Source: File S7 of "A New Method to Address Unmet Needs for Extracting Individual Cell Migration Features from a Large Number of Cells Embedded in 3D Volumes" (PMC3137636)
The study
The authors develop software that automatically detects and follows many unlabelled cancer cells in 3D collagen gels, imaged as phase-contrast stacks (10× objective, 37°C).

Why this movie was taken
It is a small crop cut out around one tracked cell (labelled "cell 91"). There is no fluorescent marker; grey level is phase-contrast signal, in which cells in focus appear bright with off-focus rings. Single panel: mean-intensity projection of 5 Z-slices (8 µm apart), 100×100 voxels; axes are in voxels (0.78 µm each, so about 78 µm across). The crop is re-centred on the tracked cell, so its own travel is not seen as displacement in the frame. The title gives cell number, t and z (tracked depth, apparently in slices). t runs from 290 to 718 and appears to be the stack number; stacks were taken every 4 min, so about 28.5 h. The gel composition and cell line are not stated for this file; the only line named in the paper is human U373 glioblastoma.

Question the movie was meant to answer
What do the shape and behaviour of a single cell in a 3D gel look like over time?

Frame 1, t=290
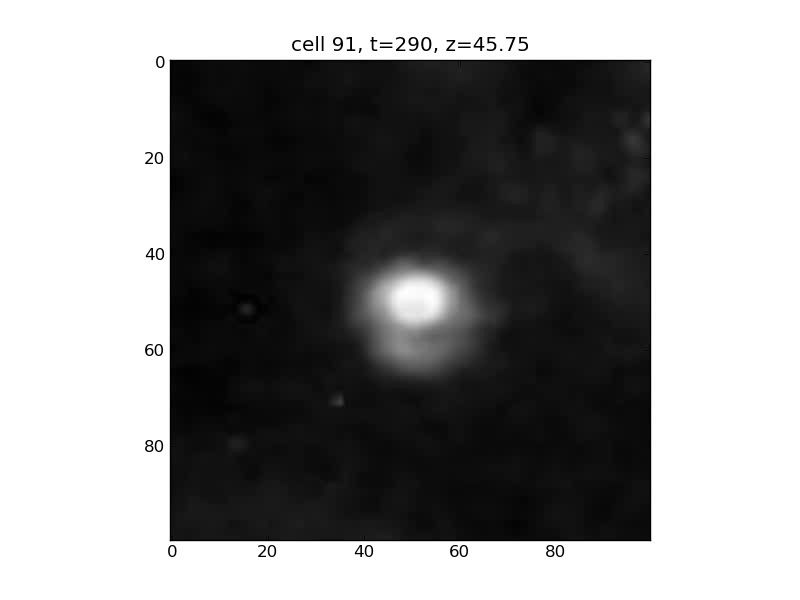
The system is a single unlabelled cancer cell embedded in a collagen gel, probably a U373 glioblastoma cell, though the line is not stated for this file. In fibrous gels, such cells generally move by pushing out actin-driven protrusions, gripping collagen fibres through integrins, and pulling the body forward with actomyosin contraction; the nucleus, the stiffest part, often has to squeeze through the pores. Cells can also migrate in a rounder form, driven by cortical contractility and blebs, or stop and round up to divide. By following one cell for about 28 hours, the movie asks how it shifts between such states. Because the crop travels with the cell, shape is the readout here rather than displacement.

At the start the cell is compact and weakly polarised: its refractile body is nearly round, roughly 13 µm across, and has no long process reaching into the matrix. A dimmer, broader lobe abuts one side, and a faint short point projects from the flank. The lobe could be cytoplasm lying at another depth, a broad protrusion, an adjoining cell or an off-focus ring; one frame cannot decide. Roundness alone does not show mitosis, since a resting or poorly adherent cell would look similar.

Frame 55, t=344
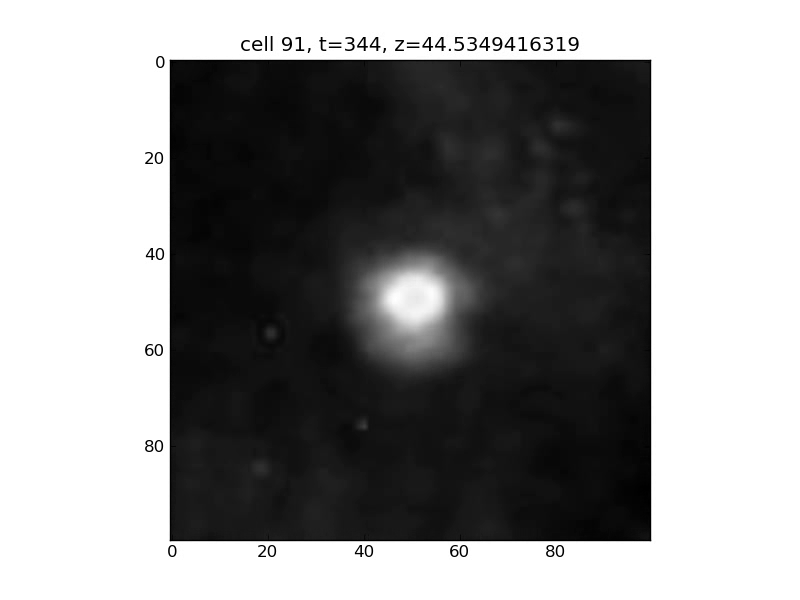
Over about 3.6 hours the cell stays compact but restless: it repeatedly deforms without settling into a stable front and rear. The refractile body elongates and turns, the flanks bulge unevenly, and by t=344 the cell is nearly round again. Cortical actomyosin tension, with brief protrusions that fail to hold the collagen, would produce this, though rotation or focus changes could add to it; no filament or adhesion is visible to test the idea.

The clearest attempt comes at t=325, when a short process pushes out of one flank. It has split into two prongs by t=327 and has merged back into the body by t=330, so it is probably an actin protrusion that probed two directions in the collagen and held neither. A small round body lies just off the cell at t=334–336; it could be a shed fragment or a separate object.

The dim lobe persists on the same side, which favours cytoplasm or an off-focus ring over a passing neighbour. Mitotic rounding now looks unlikely, since it usually lasts about an hour and no daughters appear.

Against three sharp specks the cell wanders by up to about 20 µm and ends only about 5 µm from its start. Those specks never change their spacing, so they may lie in the optics; against a fainter cluster of flecks, more likely gel material, it ends roughly 15 µm away, and stage or gel drift probably makes up the difference.

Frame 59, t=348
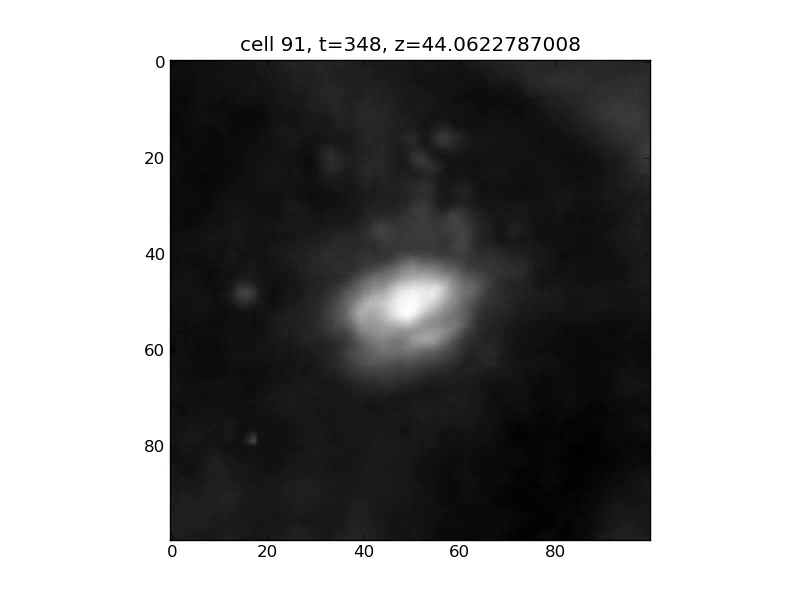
The cell breaks out of its back-and-forth phase and makes a directed run, stretching along an axis close to its path. Nearby specks and the fainter flecks all slide past it together, giving about 18 µm in 16 min, with nearly half of that in the last 4 min. Round at t=345, the body narrows to a point at its leading side by t=347. By t=348 it is a tilted oval with curved internal bands, perhaps cytoplasm at different depths. A grip on collagen at the front followed by actomyosin contraction could produce this, though no adhesion or fibre is visible. The flecks recede as far as the sharp specks do, so stage motion is unlikely to mimic the travel, and it could not mimic the change in shape.

A small body emerges from the rear flank at t=345–346, then recedes at the same rate as the specks. It therefore stays put while the cell leaves, making a shed fragment or separate object likelier than a protrusion; the round body seen off the cell at t=334–336 may be the same one.

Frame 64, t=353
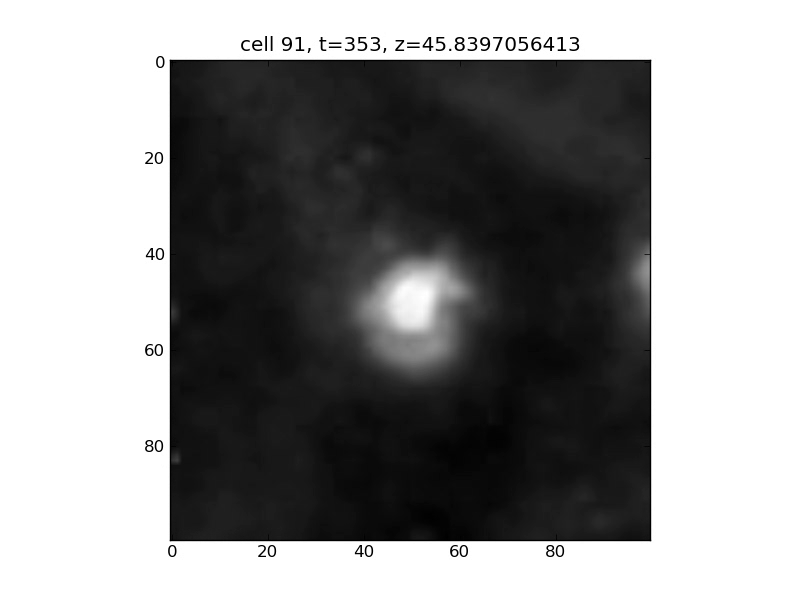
The cell continues its run but slows, and it pulls its elongated body back into a compact shape. Specks around it slide rearward together by about 13 µm in 20 min, roughly three-quarters of that by t=351, so its speed falls from about 3 µm to roughly 1–2 µm per stack. The broad oval shortens over the same period into a small, bright core with the dim lobe still alongside. This order fits a stretched cell contracting and drawing its rear in, though rotation or refocusing as the tracked depth changes could also narrow its outline.

At t=352 the leading flank roughens, and by t=353 it carries a short, hooked spur a few micrometres long. This is probably a new actin protrusion or a bleb probing the collagen, but it is too brief to show that it has gripped.

A bright body, probably another cell, enters view about 37 µm ahead as the tracked cell advances. Nothing shows contact or attraction between them.

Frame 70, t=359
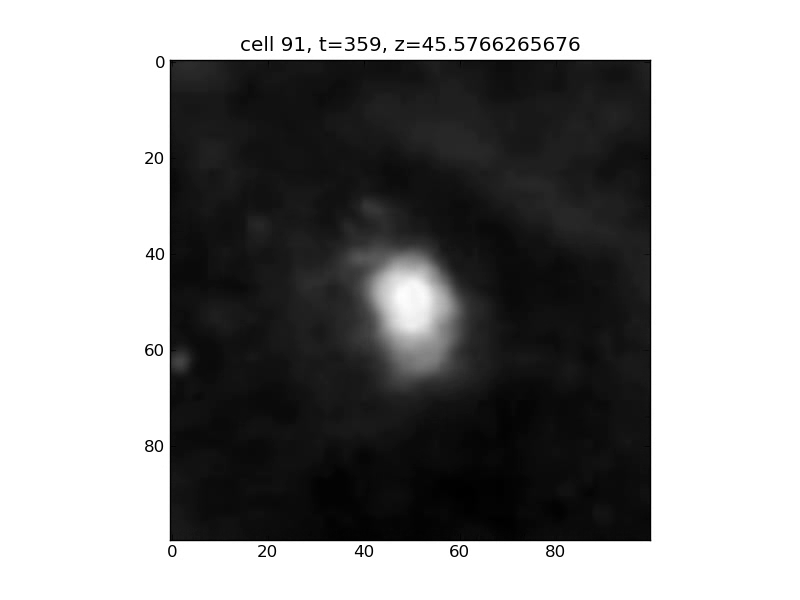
The cell drops its first front, pauses, then sets off on a new course roughly at right angles to the earlier run. By t=354 the hooked spur is gone, and by t=355 the body is compact and many-sided while travel slows to about 1 µm per stack. A protrusion that failed to hold the collagen and was pulled back would explain this. At t=356 a small knob sits off the same flank, but it does not last either.

From t=356 the surrounding specks drift together again, giving about 6 µm of travel in 16 min. The cell lengthens into an oval roughly along this new path by t=358–359, which suggests front–rear polarity has re-formed, probably through actin growth at a new site and contraction behind, though shifts in tracked depth at t=357–359 could add to the shape change. The dim lobe now happens to trail, but it has lain on this same side through the earlier run at right angles, so it says little about polarity and may be partly an off-focus ring.

The bright body ahead of the old course fades from view by t=355, without any visible contact, so it cannot be shown to have caused the turn.

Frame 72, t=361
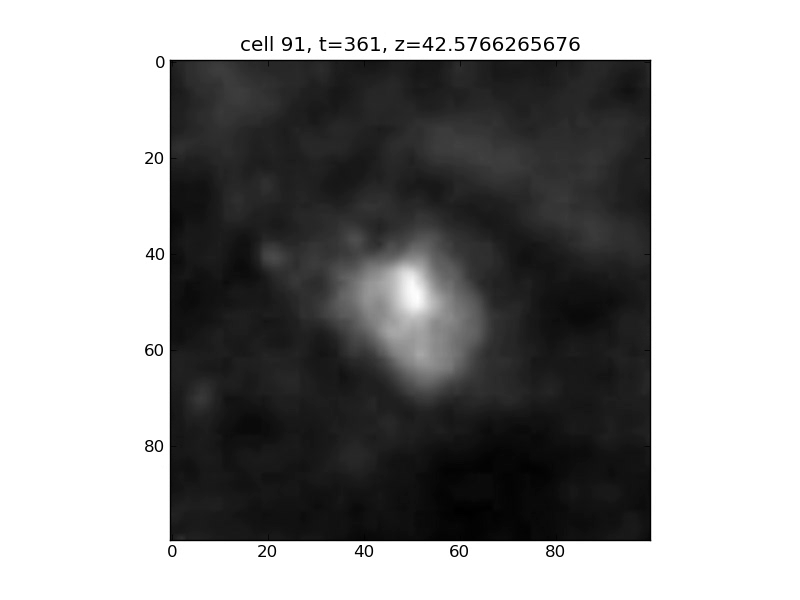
The cell keeps to its new course and opens a broad front on its leading side. Surrounding specks slip rearward together by roughly 6 µm in 8 min, more of it in the second step, so the cell is probably speeding up. At t=359 only faint flecks lie just ahead of the smooth oval body. By t=360 two uneven lobes extend several micrometres from that side while the tracked depth is unchanged, making a real protrusion likelier than refocusing. Actin-driven ruffling, or blebbing under cortical pressure, could push out such lobes; neither actin nor adhesions are visible to tell them apart.

By t=361 the cell appears much broader and dimmer, with only a narrow bright core. Spreading and flattening would do this, but the tracked depth jumps three slices (about 24 µm if z counts slices), so other cell regions or off-focus light may account for much of it. The protrusion supports the earlier idea of renewed front–rear polarity, but whether it grips the collagen remains unknown.

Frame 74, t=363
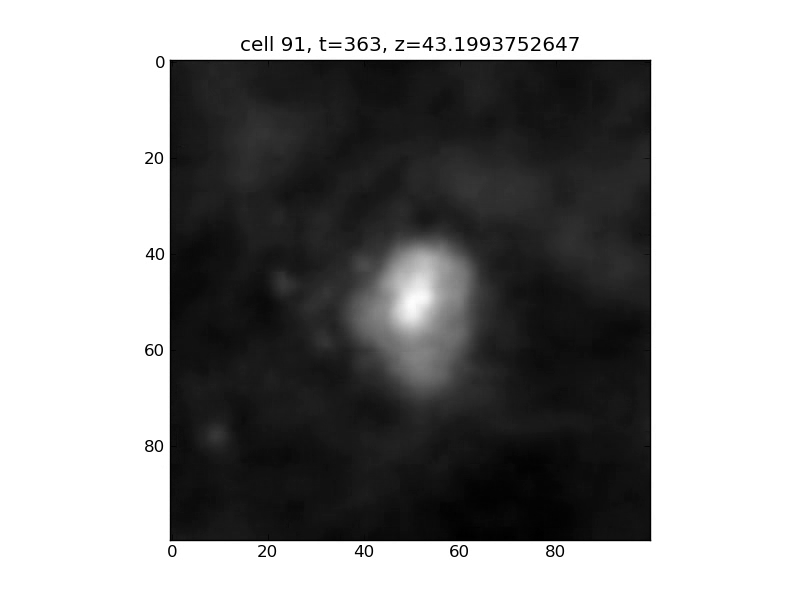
The cell keeps travelling on its new course, and its mass gathers into the leading half. Nearby specks slip rearward together by about 6 µm in 8 min, at a fairly even 2.5–3.5 µm per stack, so the speed-up noted earlier has levelled off.

The faint leading point present at t=361 is gone by t=362, when the bright core becomes round. By t=363 a smooth, broad lobe has brightened at the front, the core stretches toward it, and the body narrows across its path while a dimmer part trails. Cytoplasm pushed forward by actomyosin contraction at the flanks or rear could produce this, as could thickening of the front as the body follows its protrusion; nothing here shows contractility directly.

Tracked depth changes by only about 0.6 slice, so refocusing is a weaker explanation than at t=361, though rotation remains possible. The broad, dim envelope persists at this depth, so it was not a one-stack artefact, but true flattening is still unproven.

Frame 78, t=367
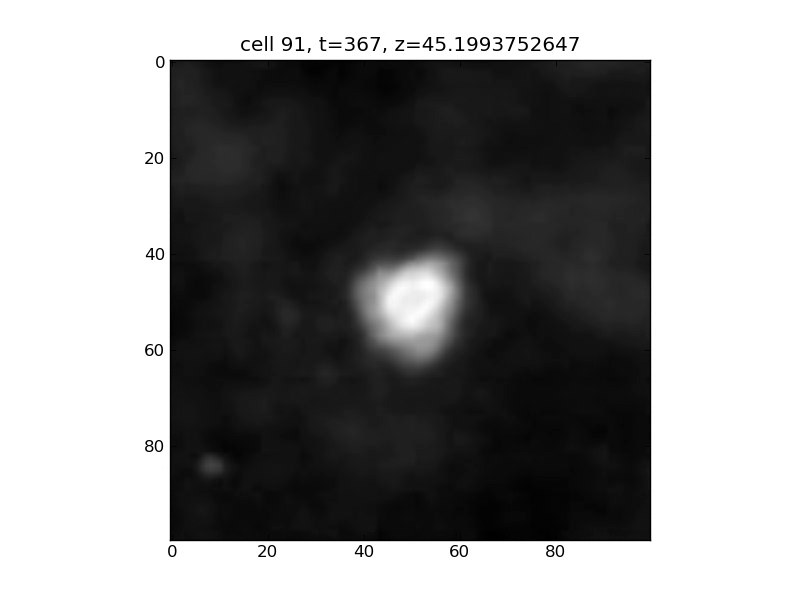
The cell ends its run by bringing up its rear, then stalls as a compact body. Nearby specks slip rearward by about 5 µm over the first 8 min, barely 1 µm in the next step, and then stop.

As the cell slows, the smooth front breaks into two short points at t=364–365, which are gone by t=366. The trailing lobe shortens by about 3 µm between t=365 and t=366 while tracked depth is constant, so real retraction is likelier than refocusing. Protrusions losing their hold while actomyosin contraction draws in the rear would fit, though neither adhesion nor myosin is visible.

The broad envelope disappears mainly as tracked depth shifts two slices by t=365, which weakens the earlier flattening idea and favours a contribution from off-focus light. By t=367 blunt bulges appear at one flank and one front corner, probably new actin protrusions or blebs, with no single side yet dominant.

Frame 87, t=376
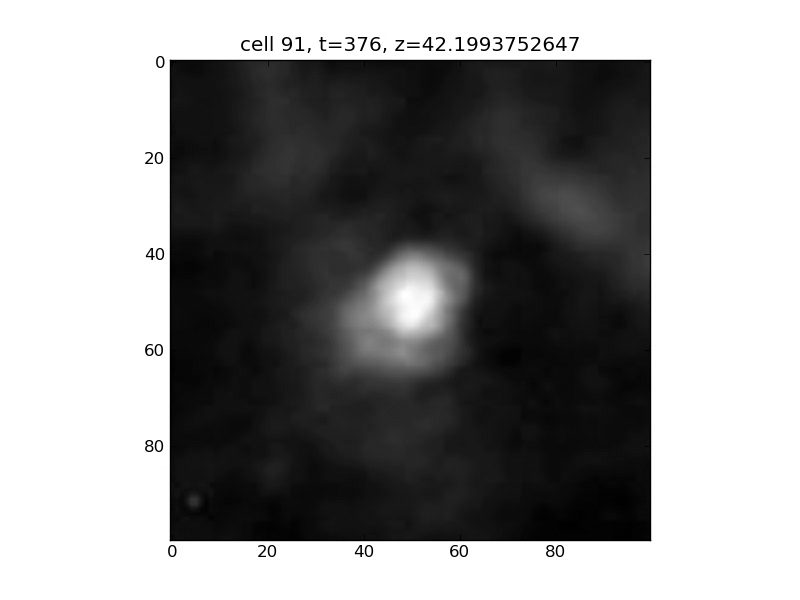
The stalled cell resumes a slow, uneven crawl, cycling between spreading and contracting. At t=368 one corner draws out into a short point, but by t=370 it has merged into a broad, uneven skirt around the bright core, about 20 µm across. The skirt pulls in almost completely between t=372 and t=373, leaving a bright oval roughly 13 by 17 µm.

Tracked depth is the same from t=368 to t=374, apart from one stack a slice away at t=371, and it does not change across the collapse itself. Real spreading and retraction therefore now look likelier than refocusing; this partly restores the flattening idea I weakened at t=367. Actomyosin contraction after weak adhesions let go could produce the rapid collapse, though a tilt could contribute. Rounding for division looks unlikely, as the compact form soon sprouts small bumps.

Surrounding specks shift together by about 10 µm in 36 min, mostly at the start and end. By t=376 a broad, dim lobe spreads toward the side of travel, probably a new front, but a two-slice depth shift may exaggerate it.

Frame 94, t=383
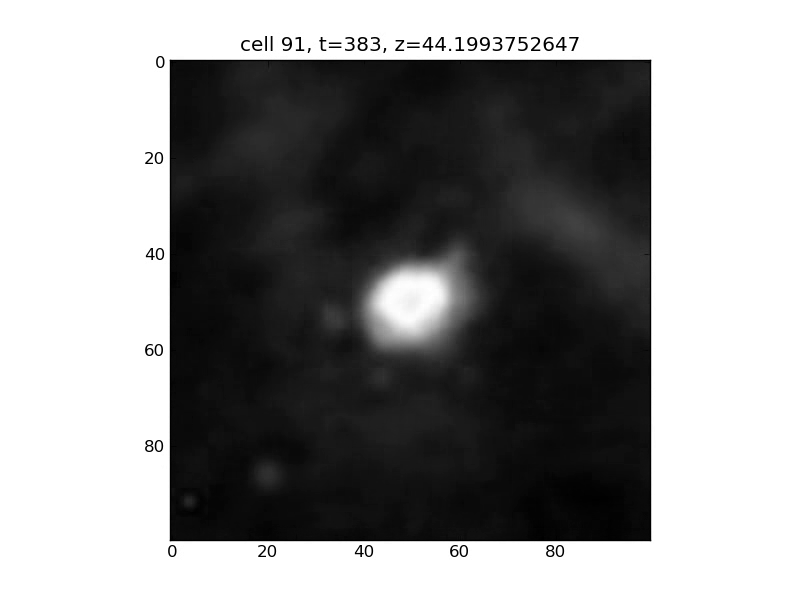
The cell advances slowly toward its broad lobe, then lets that front go, rounds up and reverses. Surrounding specks show about 7 µm of travel toward the lobe in 20 min, followed by about 8 µm back in only 8 min, leaving almost no net gain. The lobe persists and changes shape from t=376 to t=381 at constant tracked depth, which supports it as a real, weakly anchored front.

At t=382 the skirt is largely gone and the body is a bright, compact core about 14 µm across. Actomyosin recoil after adhesions failed would explain the fast reversal, although two one-slice depth shifts may exaggerate the rounding, and gel or stage motion could contribute to the travel.

The old front leaves a short point at t=382. By t=383 a fleck lies roughly where its tip had been, perhaps a torn-off remnant or a separate object newly in focus. A thin spike now extends from the opposite flank, probably a new actin protrusion. Whether it grips collagen is unknown.

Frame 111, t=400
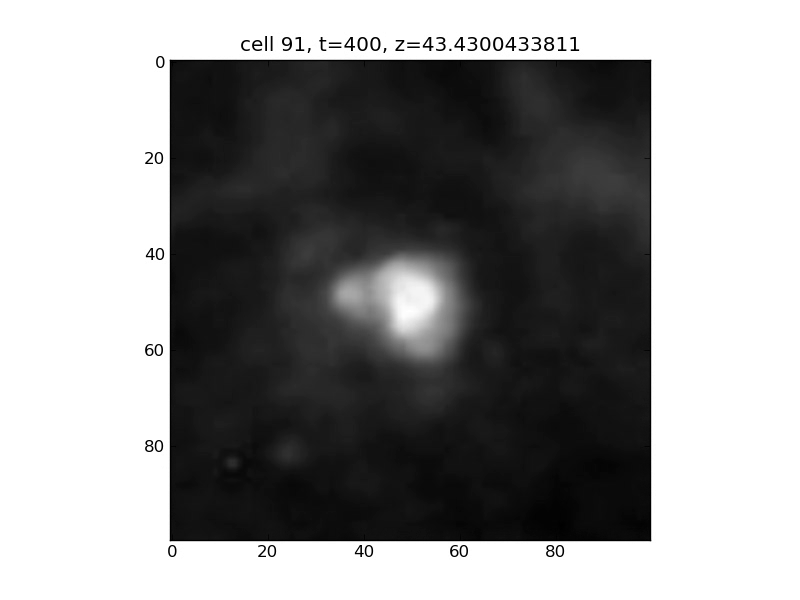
The cell abandons its reversal, drifts back, then turns onto a new course, still unable to hold one front for long. Nearby specks imply about 4 µm more of reversal by t=386, roughly 8 µm back toward the old front and sideways by t=392, then about 10 µm at a steep angle to that by t=400.

The thin spike is gone by t=386, so it probably never gripped firmly, and the body rounds to about 15 µm. A skirt spreads at t=392 and has mostly retracted by t=394 at constant tracked depth, repeating the earlier cycle. By t=397 a ragged process points along the new path, probably an actin-driven front, and by t=400 it is a smoother lobe.

The fleck beside the old front keeps pace with the specks until t=394, so it is fixed in the gel. At t=400 a blunt knob about 6 µm wide joins that flank close to the fleck's expected place. It could be a bleb, a protrusion contacting the fleck, or the two overlapping, and a one-slice depth shift may brighten it.

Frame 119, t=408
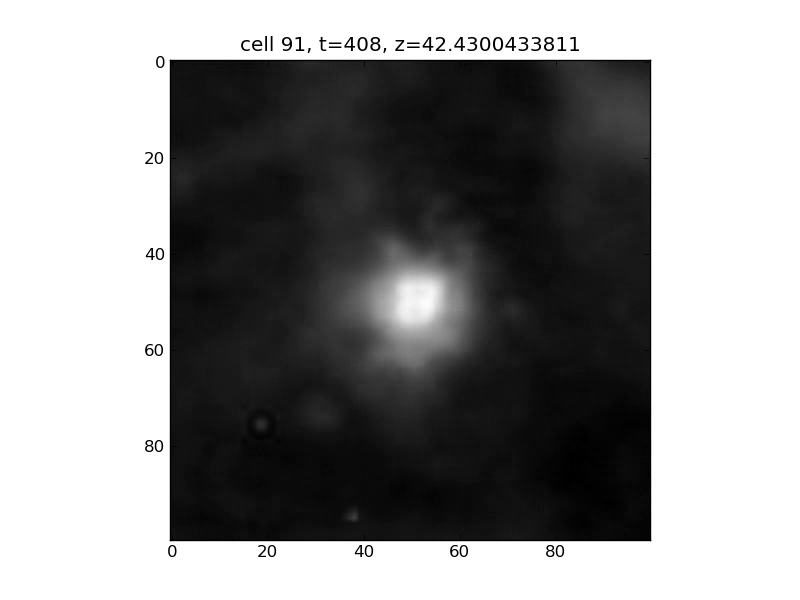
The cell follows its front for one short burst, then turns roughly at right angles, still without lasting polarity. Nearby specks barely shift until t=403, then imply about 6 µm of travel toward the front lobe in 8 min, followed by about 6 µm sideways by t=408. The lobe stretches forward at t=403, just before the burst, which fits a protrusion briefly gripping collagen before actomyosin pulls the body after it.

The knob on the flank slips toward the rear almost in step with the specks as the body advances. It is therefore probably the gel-fixed fleck, or a protrusion anchored to it, which makes the bleb I suggested at t=400 less likely. The cell spreads toward it at t=404, and its outline becomes many-cornered at t=405, perhaps as several sites pull at once.

By t=408 the compact core sits in a ragged, dim skirt, reaching partly toward the new path. This resembles the earlier spreading phases, but a one-slice depth shift may exaggerate it and dim the knob.

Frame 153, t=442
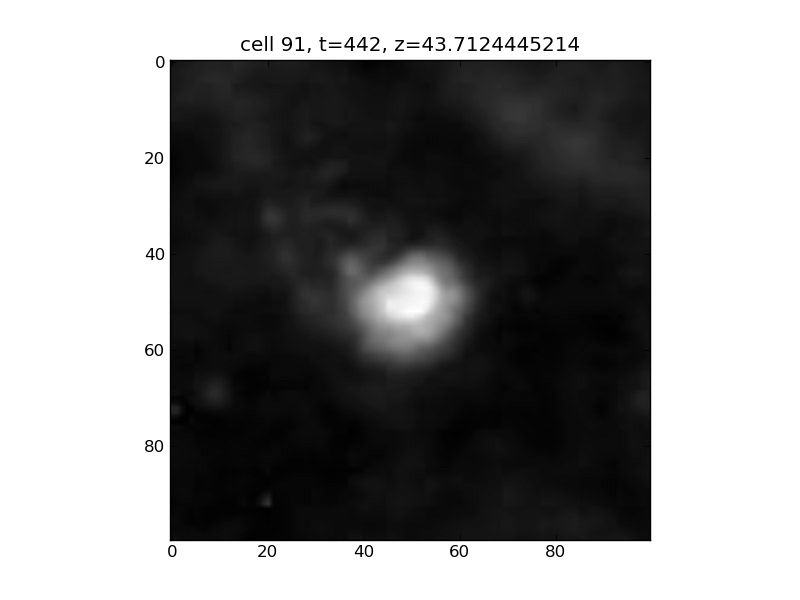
The cell makes one long excursion past its knobbed flank, returns almost exactly to where it began, then leaves on a new course, again without lasting polarity. Until t=421 it only shifts back and forth by up to about 6 µm, and the skirt seen at t=414 contracts into a compact core by t=419. Against the blurred gel spot it then travels about 18 µm between t=421 and t=428, is back within about 3 µm of its starting place by t=434, and moves about 13 µm to another side by t=442.

The excursion begins with a tapered process on the knobbed side at t=423, which has become a bright lobe about 11 µm from the core by t=425. A second bright lobe sits on the neighbouring flank at t=427, and both have been absorbed by t=429. That argues against division and favours thick protrusions or blebs, although one-slice depth shifts at t=423–426 may exaggerate the first. It lies roughly 6 µm from where the gel-fixed knob should be, so my fixed-fleck reading at t=408 cannot explain it alone. Brief grip followed by actomyosin pulling, then lost anchorage and elastic recoil, would fit the out-and-back path, though none of these is visible.

By t=442 the cell is compact again, and faint flecks trail behind it where its body sat at t=425–431. They are probably membrane remnants or retraction fibres torn off as the rear let go, or gel material now uncovered; one lies close to the expected place of the old knob.

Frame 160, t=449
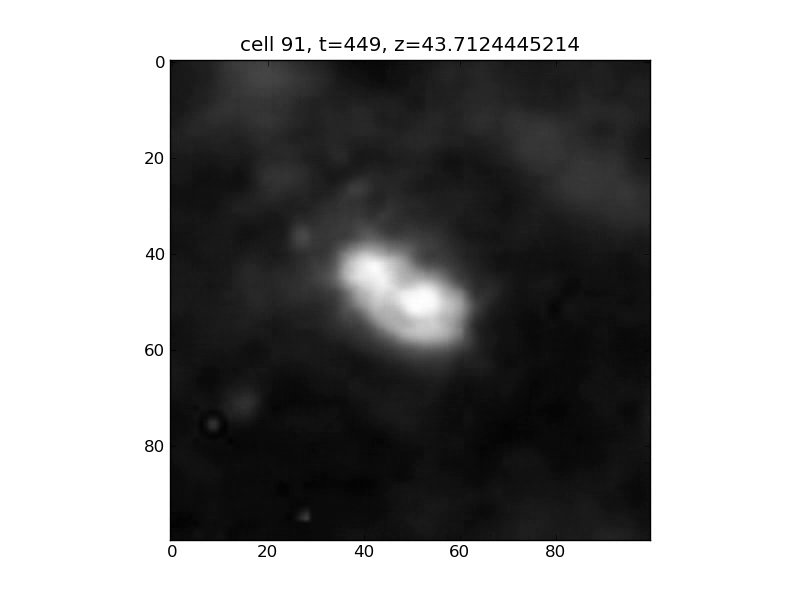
The cell pauses as a compact, restless body, then abruptly turns back toward the flecks it had left behind. From t=442 to t=447 its ragged rim puts out and loses small points around a bright core, with under 2 µm of travel. At t=448 a tapered process about 10 µm long reaches the nearest fleck. One stack later that process has become a thick, bright lobe, and the core has moved about 5 µm the same way relative to nearby specks.

The lobe lies within about 3 µm of where the fleck should be. The cell has therefore probably gripped the collagen or its own remnant there, and actomyosin contraction has then driven cytoplasm into the process, though no adhesion is visible. The flecks keep pace with the specks, supporting gel-fixed material.

Tracked depth is constant, so a real shape change is likely. The twin lobes could suggest division, but their origin as a one-sided, tapered process favours a protrusion; separation or reabsorption would decide.

